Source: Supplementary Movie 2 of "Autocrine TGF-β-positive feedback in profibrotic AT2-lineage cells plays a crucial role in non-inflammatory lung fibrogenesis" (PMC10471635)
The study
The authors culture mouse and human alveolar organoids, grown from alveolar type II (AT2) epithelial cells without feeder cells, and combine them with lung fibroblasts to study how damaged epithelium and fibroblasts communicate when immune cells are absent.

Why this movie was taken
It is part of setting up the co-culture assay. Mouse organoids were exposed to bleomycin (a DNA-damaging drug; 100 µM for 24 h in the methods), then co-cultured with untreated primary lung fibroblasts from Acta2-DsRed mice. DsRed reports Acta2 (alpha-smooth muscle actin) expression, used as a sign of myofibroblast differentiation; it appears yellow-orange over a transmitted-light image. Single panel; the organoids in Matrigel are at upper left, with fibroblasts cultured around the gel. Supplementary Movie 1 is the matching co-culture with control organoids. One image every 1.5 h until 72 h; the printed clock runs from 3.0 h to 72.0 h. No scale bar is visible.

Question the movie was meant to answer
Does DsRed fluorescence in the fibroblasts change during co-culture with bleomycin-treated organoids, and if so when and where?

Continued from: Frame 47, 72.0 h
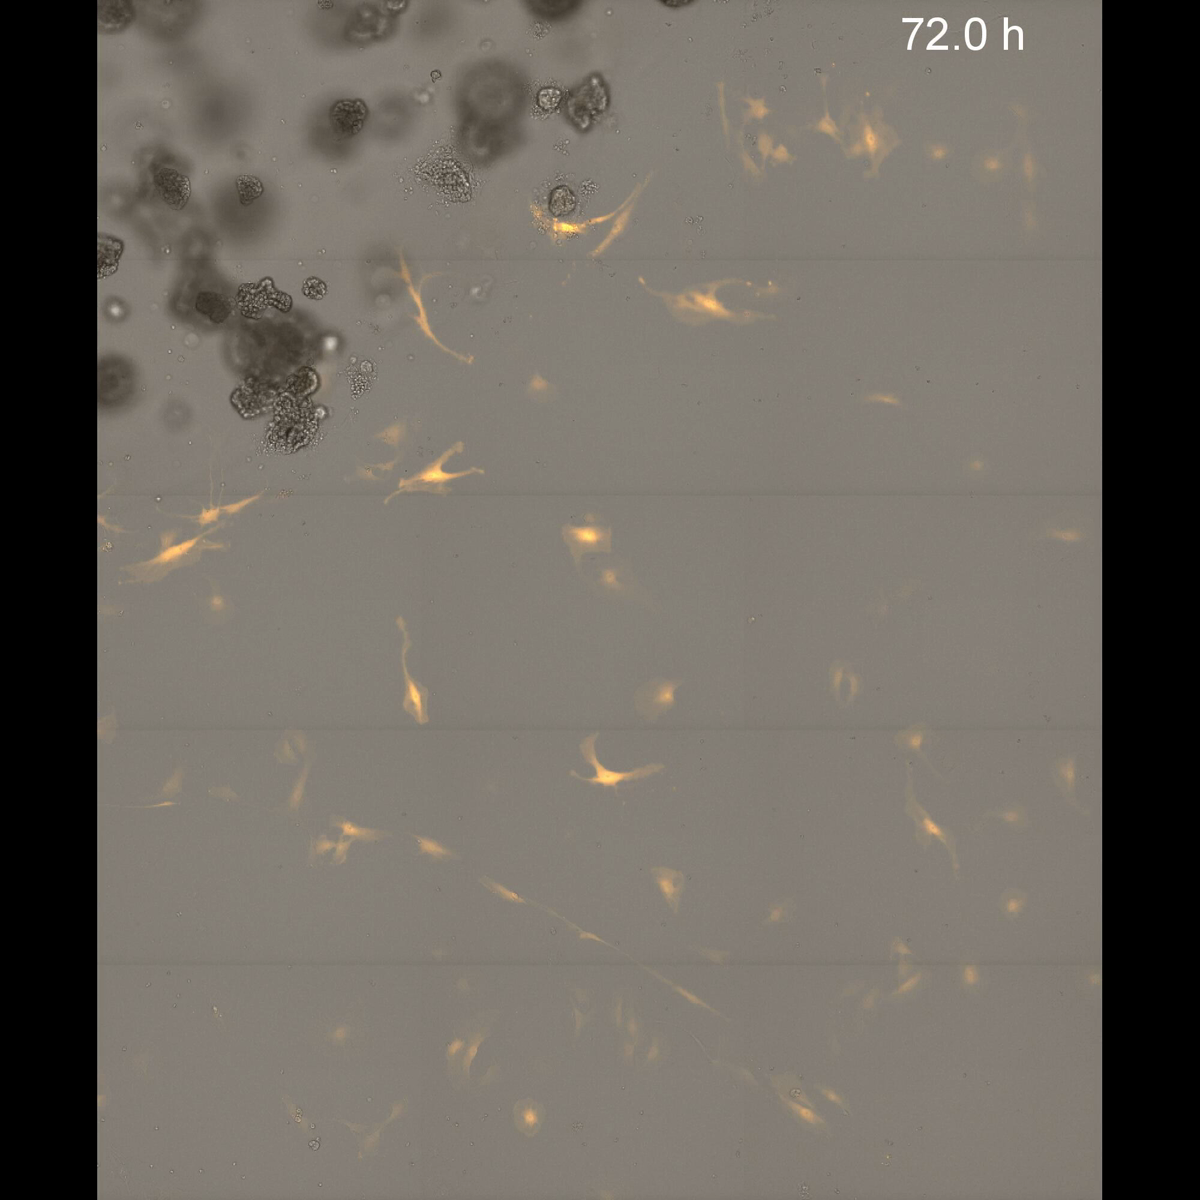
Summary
This co-culture reduces alveolar injury to two partners: AT2-derived epithelium damaged by bleomycin and untreated lung fibroblasts that report Acta2 transcription with DsRed. In other co-cultures, bleomycin-injured alveolar epithelium activates fibroblasts partly through TGF-β signalling (PMC8693665), and medium from bleomycin-damaged alveolar cells makes lung fibroblasts more fibrotic (PMC11272128).

The epithelium changed first. Rounded organoids began shrinking by 4.5-12 h, probably losing lumen fluid. Some then re-expanded or re-formed cysts between about 15 and 34 h, while others crumpled or became granular; most had collapsed by about 55 h. Few rounded cysts remained at 72 h. Control organoids shrank less at first and did not crumple by 12 h, but the largest control cyst folded at about 21-34 h and all looked smaller or darker by 72 h. Late collapse is therefore not specific to bleomycin.

The fibroblasts probably attached and flattened by 12 h, but showed no clear DsRed until about 27-30 h. Positive cells then rose to about ten at 39 h, 20-25 at 48 h, 50-60 at 61.5 h and 60-80 at 72 h. Individual cells brightened, became spindle-shaped or branched, and some migrated; at least two probably died. The staggered onset suggests that each cell crosses an activation threshold separately.

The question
Yes, DsRed fluorescence changes. It is undetectable at 3 h, faint at 30 h and keeps climbing to the end: total signal rises about tenfold from 48 to 72 h and doubles from 61.5 to 72 h, with no plateau. The first positive cells are scattered, with no proximity gradient. From about 60 h reporter becomes denser around the gel, reaching roughly three times the density of the farthest area at 72 h, though a few strong cells carry much of this.

The control co-culture starts at about the same time, at 27-30 h, but has about half the total reporter from 48 h onward, fewer positive cells at the end (roughly three quarters as many) and no consistent slope away from the gel. So bleomycin injury is not needed to start activation but may amplify it. Stiff plastic, serum or healthy epithelium could supply the shared part; human lung fibroblasts raise ACTA2 on stiffer gels (PMC9673045). With one field per condition and no fibroblast-only well, the twofold difference could also reflect cell number or well-to-well variation. DsRed maturation and persistence blur promoter timing, and unlabelled fibroblasts are too faint to give a positive fraction.

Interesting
1. Late reporter is strongest near the injured organoids, and positive fibroblasts form an almost continuous arc beneath the debris-ringed one by 72 h. This could be a short-range epithelial signal, attachment to debris or gel edge, or chance. Confidence is low to moderate, with few cells. Mapping many gel margins with injured organoids, control organoids and empty Matrigel, with and without TGF-β receptor inhibition, would test it.

2. Neighbouring organoids respond differently to the same drug exposure, some re-inflating or rebuilding a rim while others disintegrate. The divergence is clear (moderate to high confidence), but its cause is not; DNA damage, cell state or drug penetration may vary. Imaging a viability dye, γH2AX and p21 in individual organoids, with untreated controls, would show whether damage predicts fate.

3. Some Acta2-positive fibroblasts may divide while others die. One far cell becomes a pair at 64.5 h without losing total reporter, and two further pairs appear by 72 h; another cell rounds at 64.5 h and loses its DsRed within 1.5 h while its body remains, which fits death. Confidence is low for division and moderate for death. A nuclear label and a death dye imaged every 10-15 minutes, or EdU with αSMA staining, would test both.

